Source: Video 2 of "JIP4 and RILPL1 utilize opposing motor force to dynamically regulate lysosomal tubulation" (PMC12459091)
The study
The authors damage lysosomes in cultured cells with the drug LLOME and study a response, known from their earlier work, in which the kinase LRRK2 acts on lysosomes and thin membrane tubules form from them. Here they examine the protein RILPL1 in this response.

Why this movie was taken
It follows RILPL1 in a live cell. Human U2OS cells were transfected for 36 h with 3xflag-LRRK2 (not visible here) and RILPL1 tagged with the fluorescent protein mBaoJin, then treated with LLOME (probably 2 h; the caption omits the unit). Single panel, inverted display: mBaoJin-RILPL1 signal is dark on white. Some areas appear orange; the caption does not explain this colour, which may mark the brightest signal. The paper calls the long thin RILPL1 structures tubules; no separate lysosome marker is shown. Each frame is a maximum intensity projection of a confocal stack, 3 s apart; the printed clock runs from 0 to 153 s (caption says 3 min). No scale bar is given.

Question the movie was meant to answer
How do RILPL1-labelled structures behave over time in a LLOME-treated cell?

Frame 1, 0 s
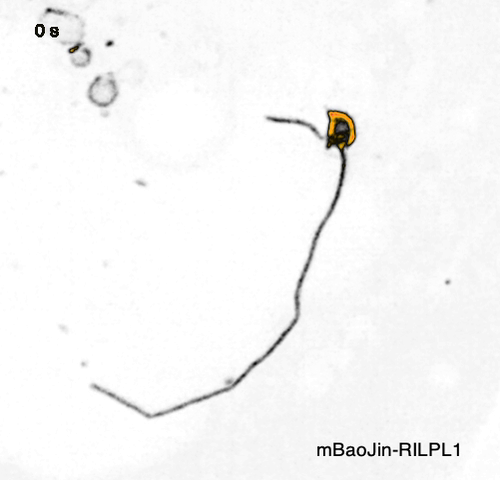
LLOME ruptures lysosomal membranes, and LRRK2 acts on the damaged organelles. In earlier work, LRRK2 phosphorylated Rab GTPases there, and the phospho-Rabs recruited effectors. One of these, JIP4, is a motor adaptor that helps draw membrane into thin tubules along microtubules. RILPL1 also binds phosphorylated Rabs, so mBaoJin-RILPL1 reports where this adaptor collects, not LRRK2 activity itself. The movie asks whether RILPL1-bearing tubules grow, retract, bend, break or stay put.

The cell has already responded: RILPL1 is on membranes and a tubule is fully formed. RILPL1 is most concentrated on one compact, ring-like body, probably a damaged lysosome or a tight cluster of them. From its base runs a single very long tubule, many times the body's length. Its straight stretches joined by sharp bends suggest that it is held along microtubules, which are not labelled. A shorter tubule ends just beside the same body; whether they are joined is unclear.

Elsewhere RILPL1 weakly rims a few round vesicles without long tubules, so its recruitment is very uneven between compartments. These are probably lysosomes, perhaps swollen, but without a lysosome marker their identity is inferred. A single frame cannot show which way either tubule is moving.

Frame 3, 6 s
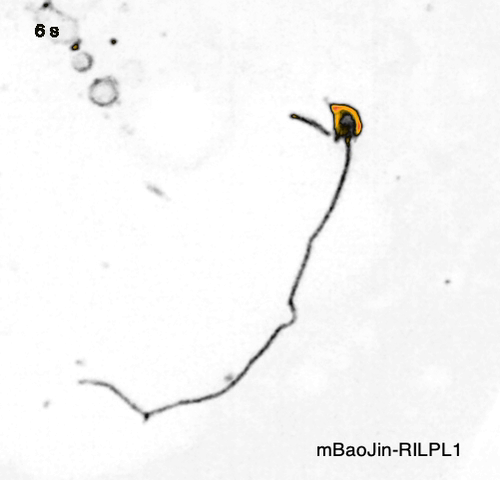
The two RILPL1-bearing tubules are behaving in opposite ways, so extension and shortening coexist in one cell. The short tubule shortens by roughly a third in 6 s as its free end draws back toward the compact body. Its signal intensifies, especially at that end, probably because RILPL1 is packed onto less membrane or gathers at the tip; tilting in depth could contribute to both changes. Its near end shifts along with the body, which favours a tether or a faint connection but does not prove one.

The long tubule instead advances modestly beyond its last sharp bend, and its tip curves onto a new course. Because the body moves slightly away, sliding of the whole structure cannot easily explain this lengthening. Midway along, a bend tightens into a hook within 3 s while its corner hardly moves, suggesting local anchorage, probably to microtubules, as neighbouring segments shift. A tiny spur appears at the last bend, perhaps a new pulling site. Opposing motors could explain both behaviours, but none is labelled.

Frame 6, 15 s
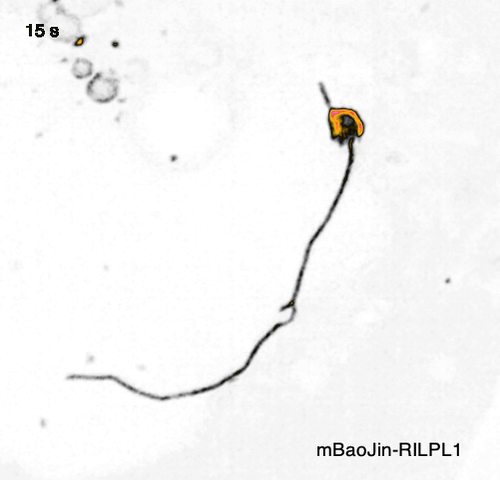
The compact body is remodelling its tubules: one is lost as another extends. The short RILPL1 tubule continues to shorten and brighten until 12 s, then is gone at 15 s, so it was probably connected and reabsorbed, though detachment or movement out of view cannot be excluded. Meanwhile a faint nub on the body's other corner lengthens steadily into a new tubule. The two coexist until 12 s, so the old one did not simply swing round.

The long tubule loses its sharp last bend and spur between 6 and 9 s and springs into a smooth arc, so that spur probably marked a brief pull or attachment that let go under tension. Its tip keeps creeping outward, but the straightened bend may supply most of that length. Fresh kinks by 15 s suggest new contacts, probably with microtubules. At the stable hook, a side branch emerges and RILPL1 concentrates at its base, perhaps because a motor is pulling membrane sideways there.

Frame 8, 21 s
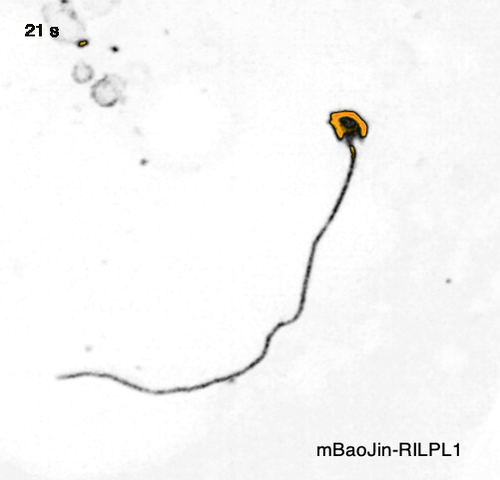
The side branch and the newer tubule both vanish while the long tubule persists, so short extensions here turn over within seconds. By 18 s the side branch and the RILPL1 concentration at its base are gone, leaving only a faint smear where the branch had been. It probably collapsed into the tubule or broke off and moved away. The adjacent corner then shifts away from the branch's side and opens, as expected if a sideways pull was released.

The next bend along stays fixed while the membrane on both sides moves, so an anchor probably lies there instead of at the corner I called stable earlier. The tip creeps outward, though smoothing of its kink supplies some of that reach.

The newer tubule stops lengthening between 15 and 18 s and is gone at 21 s, faster than the first short tubule shortened. With no fragment visible, rapid recoil is plausible, but scission or loss from view cannot be excluded.

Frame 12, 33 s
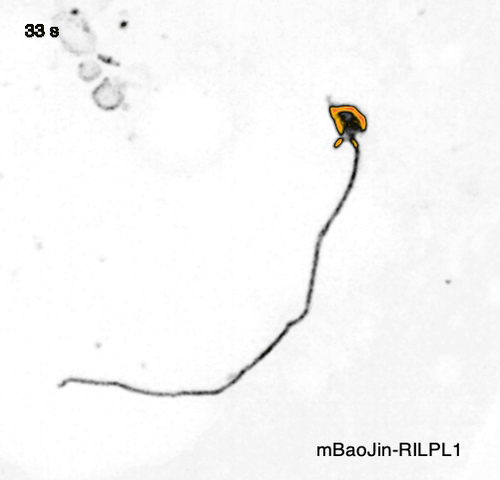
The long tubule has stopped gaining reach and instead rearranges where it is held. A tiny spur at the inner midway bend at 24 s suggests a brief sideways pull. By 27 s the midway bends have opened into a smooth arc, so the anchor proposed at 21 s was temporary. Straighter segments then form between a renewed midway bend and a corner farther out, consistent with new holding points, probably on unlabelled microtubules. The tip advances slightly until 27 s, draws back by 30 s and ends in a small hook, so slack from the opened bends probably explains the brief gain without much new membrane.

The compact body starts fresh extensions: a RILPL1-rich bud grows near the tubule base, and a faint whisker appears from 27 s. The bud's bright end looks separate by 33 s, but the brightness cutoff may hide a neck, so scission is unproven. Beside the weakly labelled vesicles, RILPL1 appears on a short rod from 24 s, perhaps a stretched-out punctum.

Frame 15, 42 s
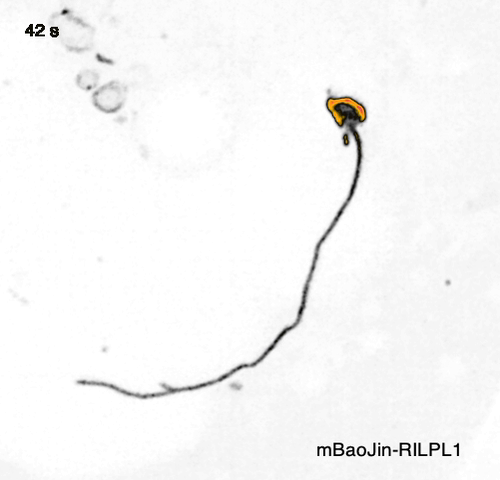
The long tubule now loses its outer hold and draws back. Between 33 and 36 s the sharp outer corner opens into an arc, so the holding point proposed there was temporary. Opening a corner at constant length should push the tip outward, yet the tip withdraws and its hook disappears, so the tubule probably shortened slightly. The tip then pauses and edges outward again by 42 s, so this was no full collapse.

As the tubule lets go at one place, a short RILPL1-bearing spur appears along its outer part from 36 s and lengthens, outlasting the earlier spurs. It points toward the tubule's tip, so it is probably a side branch drawn outward, although the free end of a second tube lying along the first would look the same.

A faint patch near the former corner is not a piece cut off here: it has stayed close to this place since 0 s, and the tubule has swept across it from one side to the other. It is probably a separate, nearly immobile vesicle carrying a little RILPL1.

The RILPL1-rich bud end swings toward the tubule base and thins. It stays close to the moving body, which favours a tether too faint to see.

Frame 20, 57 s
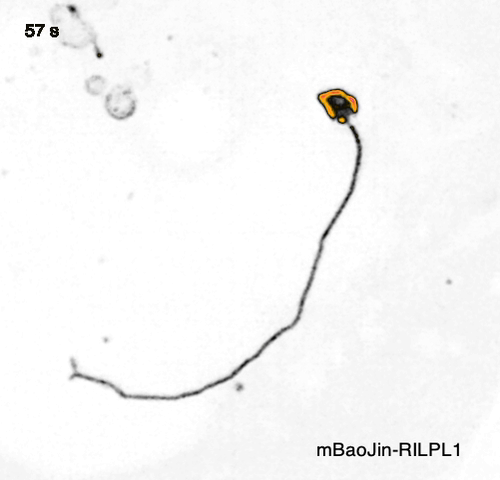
The long tubule trades one branch for another, now at its tip. The outer spur is gone by 48 s, so it too was transient, and at 57 s the tip splits into two short prongs. A hooked tip just beforehand suggests that motors, unlabelled here, may be pulling membrane along two tracks. The tip gains a little reach by 51 s, then draws back slightly as it forks. RILPL1 also gathers briefly at a midway bend around 48–51 s.

The RILPL1-rich bud rounds up and closes on the compact body, touching it by 57 s. This further favours a hidden tether and recoil, not completed scission. The tubule's neck looks faint at 57 s, but without recoil a break is unproven.

Beside the large, weakly labelled vesicle, RILPL1 caps a thin stalk joined to its rim. The rod I called a stretched punctum is therefore probably the tip of a short tubule. The patch stays put as the long tubule shifts away, favouring a separate vesicle.

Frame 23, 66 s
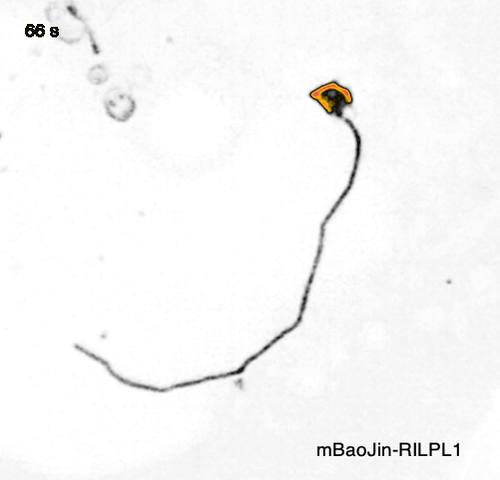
The long tubule settles the tug at its forked tip: by 60 s one prong is gone and the other has lengthened along the new course, probably because one pull won while the other let go. The gain is brief, since by 66 s the tip has drawn back a little and straightened.

Behind it, smooth curves give way to straight runs between sharp corners, as expected of a taut tube held at points. One corner forms beside the faint patch, and RILPL1 becomes denser there. By 66 s patch and corner shift slightly together and the patch elongates. The patch was in this place long before the corner formed, so it is probably still a separate vesicle, but it may now touch, be tethered to, or share a track with the tubule.

The bud merges with the compact body by 60 s, consistent with reabsorption. The body then draws out a pointed corner and moves off, and the tubule's base follows, arguing against scission at the faint neck. On the large vesicle's stalk, RILPL1 spreads from the cap along its length.

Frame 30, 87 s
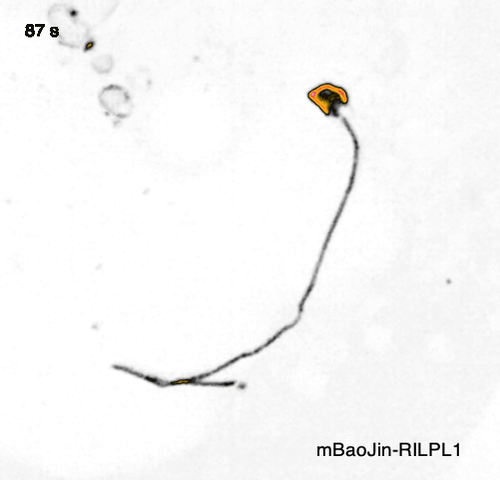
The long tubule breaks in two, the first convincing scission in this movie. At 69 s its outer tip pulls back and RILPL1 peaks at the corner beside the faint patch; by 72 s a gap separates two offset ends there. An inner bend also rounds out, as expected if tension was released. What cut it, and whether the patch took part, cannot be seen.

The outer piece remains elongated and mobile. It travels outward by 78 s, when the ends look continuous, but from 81 s they overlap side by side, which argues against lasting refusion. The inner tubule then advances far along the fragment, lengthening by roughly a quarter between 75 and 87 s, while RILPL1 pales along its free part. The same adaptor is probably spread over more length as the tube is stretched. Meanwhile the fragment's rear end slides back toward the patch. This opposed sliding suggests motors on shared or neighbouring microtubules. By 87 s the fragment's outer tip withdraws further than its rear advances, so it has probably shortened or folded. The bright overlap fits two superimposed tubules better than new RILPL1 recruitment.

The patch stays put after the break, as a separate vesicle would. On the large vesicle, the stalk collapses by 72 s, concentrating RILPL1 at the rim.

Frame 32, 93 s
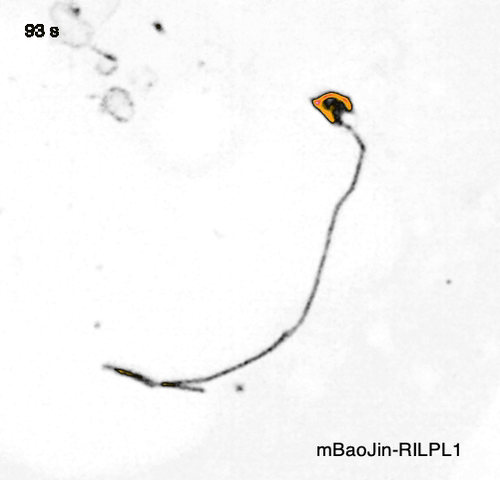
The two cut tubules slide past each other until they lie side by side almost to the fragment's outer end. The bright overlap spreads round the bend, where two strands can be told apart, and by 93 s it reaches close to the fragment's tip. The inner tubule has therefore probably extended by about two-fifths since 75 s. RILPL1 stays pale along its free part, as expected if little new adaptor joins while the membrane is drawn out. This fits motor-driven sliding on shared or adjacent microtubules, without evidence of refusion; a folded-back fragment could add to the bright overlap.

The fragment itself reverses course: after pausing beside the patch until 90 s, its rear end withdraws by 93 s while its outer tip advances. Its rear moves further than its tip, so it also seems to shorten. The patch is left behind.

The inner tubule pulls straighter by 90 s, losing its midway kinks as the bend near the body sharpens. By 93 s its outer part relaxes into an arc while a new kink forms closer to the body, so tension and holding points are redistributed within seconds.

The large vesicle regrows a stalk, and by 93 s its RILPL1-rich capped tip meets a neighbouring vesicle's rim. This could be contact or overlap in projection; fusion is not shown.

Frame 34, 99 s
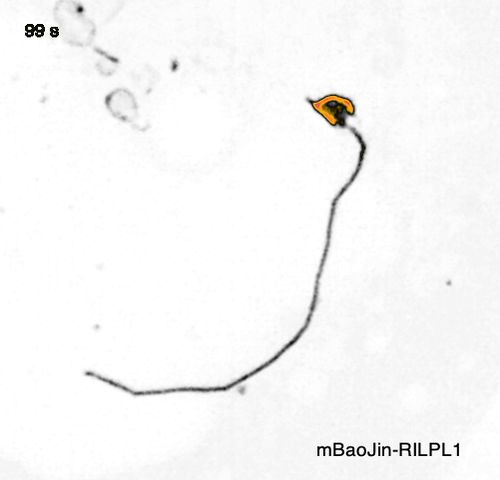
The stretched inner tubule snaps back, and the two parts of the long tubule then meet end to end, possibly rejoining. By 96 s the bright overlap is gone, and the fragment's rear end and the inner tubule's tip lie slightly offset beside the patch. The inner tubule has lost about a quarter of its length within 3 s, and RILPL1 becomes denser again along it while its total signal hardly changes. This favours elastic recoil, with adaptor packed back onto less length; a fresh cut there should have left the remaining tube pale. The fragment lengthens at both ends, so its earlier shortening was at least partly reversible, perhaps folding. By 99 s RILPL1 runs continuously through a corner beside the patch, and the outer kinks straighten as if under shared tension. Refusion is plausible, but the ends looked continuous at 78 s and then overlapped, so close contact remains possible.

The compact body draws out a short spike from its pointed corner, and RILPL1 becomes denser along the tubule near its base. The large vesicle's capped stalk thins into a rod with no sign of fusing to its neighbour, and a RILPL1-rich punctum travels steadily past, probably motor-driven.

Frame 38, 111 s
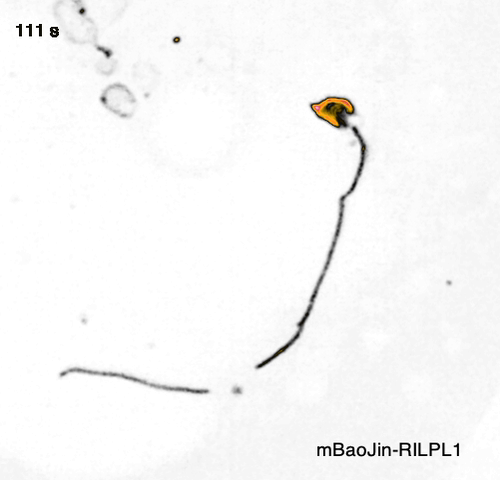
The long tubule comes apart again, and the join that seemed plausible at 99 s was probably close contact. By 102 s the fragment's rear end projects past the inner tubule's tip toward the patch, making a Y as expected of two overlapping tubes; by 105 s a clear gap separates them.

The inner tubule recoils quickly until 108 s, losing about a fifth of its length in 6 s. It becomes denser in RILPL1 from base to tip and kinks, while its total signal hardly changes, so the same membrane and adaptor are probably packed into less length. Its tip then edges outward slightly by 111 s, so retraction is not a one-way collapse.

The fragment moves outward at both ends with nearly unchanged length, so this is mainly transport, probably motor-driven, and the cut piece survives without its parent. The patch stays behind.

The compact body's spike retracts by 111 s, and the large vesicle's rod shortens into a RILPL1-rich cap. The travelling punctum reverses after 102 s and pauses by 111 s, suggesting opposing motors.

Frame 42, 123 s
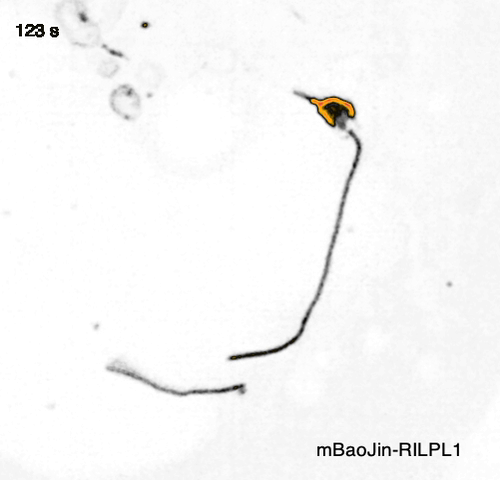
The severed fragment reverses again and travels back toward its parent, while the inner tubule regrows to meet it, so both parts remain active after the cut. The fragment's two ends shift the same way with little change in length until 120 s, which indicates transport, probably by opposing motors. By 123 s its rear reaches the patch, and its outer end moves faster and blurs, perhaps as it loses a hold.

The inner tubule's tip advances fastest from 114 to 117 s while its kinks remain, so real extension contributes. Between 117 and 120 s the kinks straighten, supplying some further reach. Its outer part stays RILPL1-dense, then swings away from the fragment by 123 s. The two now pass side by side without joining, so proximity alone does not lead to refusion.

The compact body regrows a spike from the same corner, suggesting a favoured pulling site. The large vesicle's cap stretches into a rod again, and the travelling punctum darts toward the vesicles between 117 and 120 s.

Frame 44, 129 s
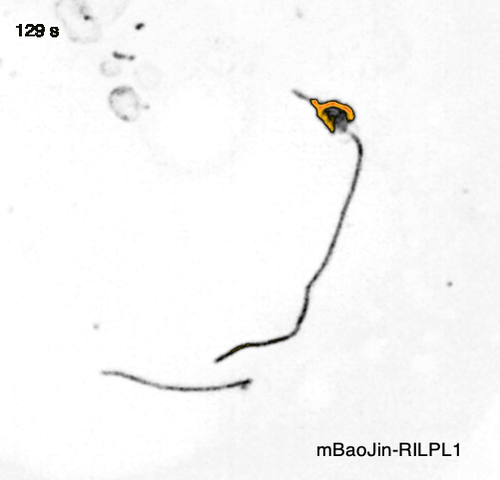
The two parts of the cut tubule keep sliding past each other, and the inner one now truly extends. Its tip advances slowly until 126 s, then faster, bending toward the fragment by 129 s. New kinks form midway and at the lower bend over the same interval, so straightening cannot supply this reach, unlike at 120 s. Membrane is probably drawn out from behind, perhaps by a motor at the RILPL1-dense outer part. The base shifts slightly away from the compact body across a still-faint neck, so some sliding may contribute, and attachment remains uncertain.

The fragment's sharp bend relaxes into an arc by 126 s, and by 129 s both ends have moved apart, as if pulled in opposite directions. Its rear passes the patch. The overlap with its parent grows, yet a clear gap remains, again without refusion.

The compact body's spike persists. The rod's near end withdraws from the large vesicle and no connection is visible by 129 s, so it may have detached, though a faint tether is possible.

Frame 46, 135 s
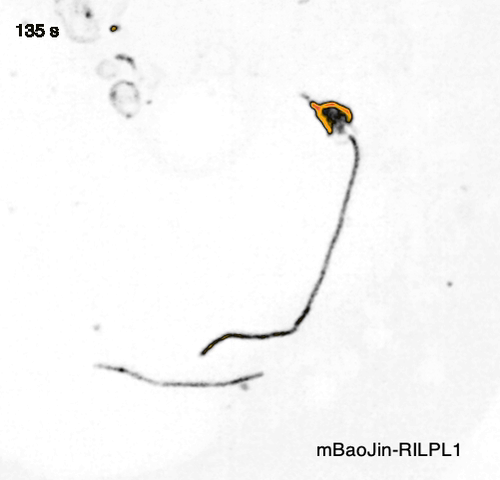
The severed tubule is now stretched from both ends, lengthening by about a tenth in 6 s. With no parent to feed it, extra length must come from its own membrane, and RILPL1 dims along most of it as if the same adaptor were spread over a longer, perhaps thinner, tube; a change of focal depth could add to this. From 132 s a RILPL1-rich knot marks its outer arm and stays in place while the outer end reaches past it and the rear slides the other way, so the knot may be a local holding point or a small fold. Opposing motors, unlabelled here, would explain the pull. The patch stays behind as the rear end slides past.

The inner tubule keeps extending, slightly more slowly after 132 s. Its midway kink straightens by 132 s, releasing slack that probably accounts for only part of the gain, while the lower bend holds and its tip curves onto a new course. RILPL1 stays dense in its outer part but pales toward the base. Overlap grows again without refusion.

The compact body's spike holds until 132 s, then shortens. The rod bends yet remains apart from the large vesicle, supporting detachment, and the travelling punctum keeps changing direction.

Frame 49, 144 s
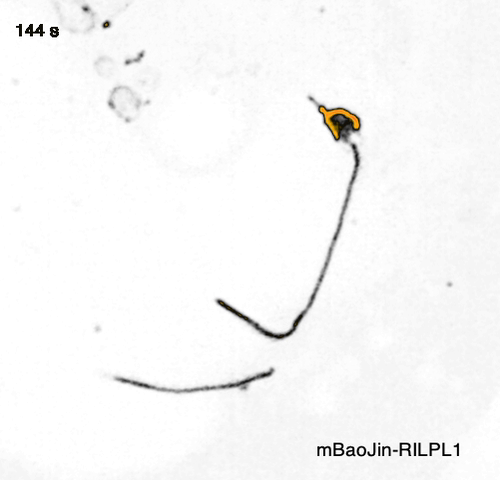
Both halves of the cut tubule abruptly let go at their outer ends, showing that long extension here relies on holds that can fail within 3 s. Until 141 s the inner tubule's tip keeps advancing past a sharpening midway kink, while RILPL1 pales toward its base. By 144 s the kink is gone and the outer part has swung away from the fragment into a straight, still RILPL1-dense arm. The tubule is about a tenth shorter and denser again near its base. The kink and tip were probably anchored, and their release let the membrane recoil. The straightness suggests fresh tension, perhaps from a motor on another microtubule. The lower corner also rounds into an arc.

The fragment slides outward at 138 s, its rear end withdrawing to the patch, then is drawn out further and is longest at 141 s. The RILPL1-rich knot on its outer arm stays in place throughout. By 144 s the knot is gone, the outer end has fallen back to where it lay, and the rear advances, so that place was probably a hold that failed. RILPL1 becomes denser along the fragment, consistent with relaxation, but a faint tail makes shortening uncertain.

The compact body keeps a thin spike, and the rod kinks while still apart from the large vesicle.

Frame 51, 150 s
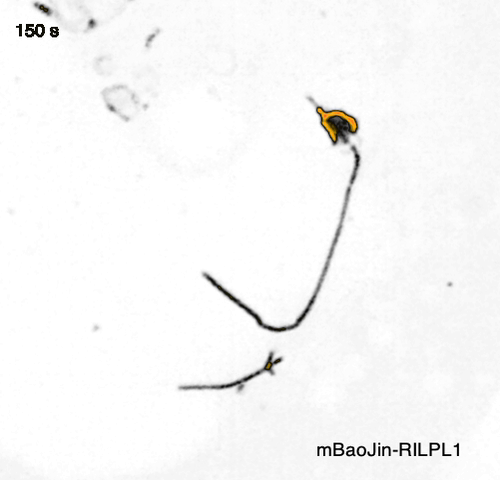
The severed fragment collapses toward its rear end, losing about a third of its visible length in 6 s. Its outer end sweeps inward, fastest by 147 s, while the rear barely advances, so true shortening, which was uncertain at 144 s, now dominates over sliding. RILPL1 becomes about two-fifths denser along it while its total signal hardly changes, so the adaptor appears to stay on the shrinking tube. RILPL1 gathers at the rear by 147 s, and by 150 s that spot opens into short prongs. Membrane freed by shortening probably feeds them, with motors (unlabelled) pulling along several tracks; unfolding of a crumpled end is an alternative. The patch stays behind beside the tube.

The inner tubule recovers from its recoil. Its straight outer arm lengthens steadily, away from the fragment, and its lower arc shifts the same way. A new kink suggests renewed holding, and RILPL1 spreads more evenly along the arm, as if membrane is being drawn forward.

The compact body keeps its spike. The detached rod straightens and moves farther from the large vesicle, so it travels independently.

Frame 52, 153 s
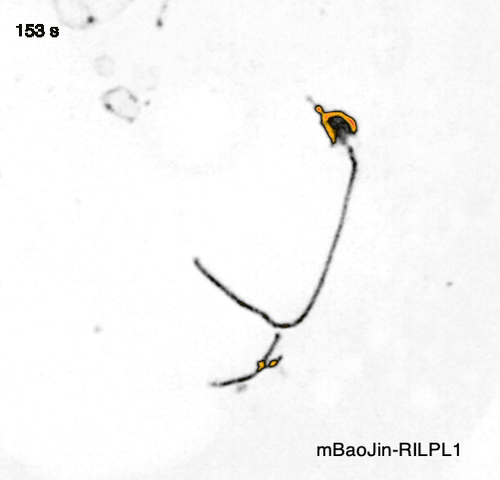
The severed fragment turns one of its rear prongs into a true arm while its outer end keeps collapsing. The outer end draws in by roughly another third of the main stem as the prong pointing toward the inner tubule more than doubles in length and another fades. RILPL1 becomes densest at the fork and on a shorter side prong. This coupled loss and gain supports freed membrane feeding the prongs, more than mere unfolding, probably under motor pull. The arm stops just short of the inner tubule, so rejoining is not shown.

The inner tubule's tip advances again, and its straight arm bows and kinks, so straightening cannot supply this gain. Its base shifts closer to the compact body, but the faint neck leaves attachment unresolved. The spike persists; a tailed punctum near the vesicles may be the detached rod.

Over the movie, RILPL1 tubules extend, retract, branch and bend, and one breaks into parts that both remain active. Lasting refusion is never established.

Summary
LLOME ruptures lysosomes. In earlier work, LRRK2 then phosphorylated Rabs, which recruited adaptors including JIP4, and JIP4 promoted tubules that release membrane; LLOME also brought RILPL1 to lysosomes in a LRRK2-dependent way (PMC10848721). Here RILPL1 concentrates on one compact body, probably a damaged lysosome or cluster, which already bears a very long tubule at 0 s. A shorter tubule shrinks and is gone by 15 s, and a newer one grows and vanishes by 21 s. The long tubule's spurs and bends change within seconds, suggesting transient holds, probably on unlabelled microtubules. It breaks at 69–72 s. The inner part then probably stretches along the severed piece by about two-fifths and snaps back by 96 s. The parts meet near 99 s but are clearly apart by 105 s. The inner tubule recoils, regrows from about 111 to 141 s, snaps into a new course by 144 s and lengthens again. The fragment travels both ways, is longest at 141 s, then shortens sharply from 147 s while rear prongs form, one becoming an arm by 153 s. Tension from opposing motors, released when holds fail, would explain much of this, but motors were not imaged.

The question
RILPL1-labelled tubules are highly dynamic: they extend, retract, bend, branch, break and slide, while some stretches hold still for seconds. Retraction and growth appear at 0–21 s, a spur and a forked tip at 36–57 s, scission at 69–72 s, stretch and recoil of the inner part at 75–96 s, fragment transport at 105–123 s, renewed extension at 111–141 s, and shortening with forking at 147–153 s. Lasting refusion is not established.

The movie clearly answers how these structures behave in this cell, but only partly answers the wider question. It shows one cell expressing added LRRK2 and RILPL1, without a lysosome marker or untreated control. It cannot show what RILPL1 itself does, which motors act, or how a tubule first forms.

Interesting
1. The severed piece travels, stretches and forks without its parent (72–153 s). It may carry its own motors and become a transport carrier. Independent motion is fairly certain; cargo and fate are unknown. Companion movies with JIP4 make microtubules likely: tubules there lie along labelled microtubules, and a detached piece hardly moves for over 3 min after nocodazole, while pieces in the untreated cell wander. Test by imaging lysosomal membrane and content markers with labelled microtubules, while inhibiting dynein or depleting kinesins.

2. RILPL1 dilutes and concentrates with tubule length. It pales along the inner tubule's free part or base as that tubule extends (75–93, 111–141 s) and recovers as it recoils (96–108, 144 s). The fragment dims while stretched (126–141 s), and its density rises as it collapses (144–150 s) with nearly constant total signal. RILPL1 therefore probably exchanges slowly and stays with its membrane. Confidence is moderate, since overlap and focal depth also alter signal. Test by photobleaching RILPL1 on tubules alongside a membrane marker.

3. One body is RILPL1-rich throughout, while nearby vesicles are weakly rimmed and make only short stalks or rods. Damage or phospho-Rab levels may set tubulation capacity. The unevenness is clear in this cell; its cause is a guess. Test by imaging damage and lysosome markers before fixing and staining phospho-Rabs, with and without LRRK2 inhibitor.

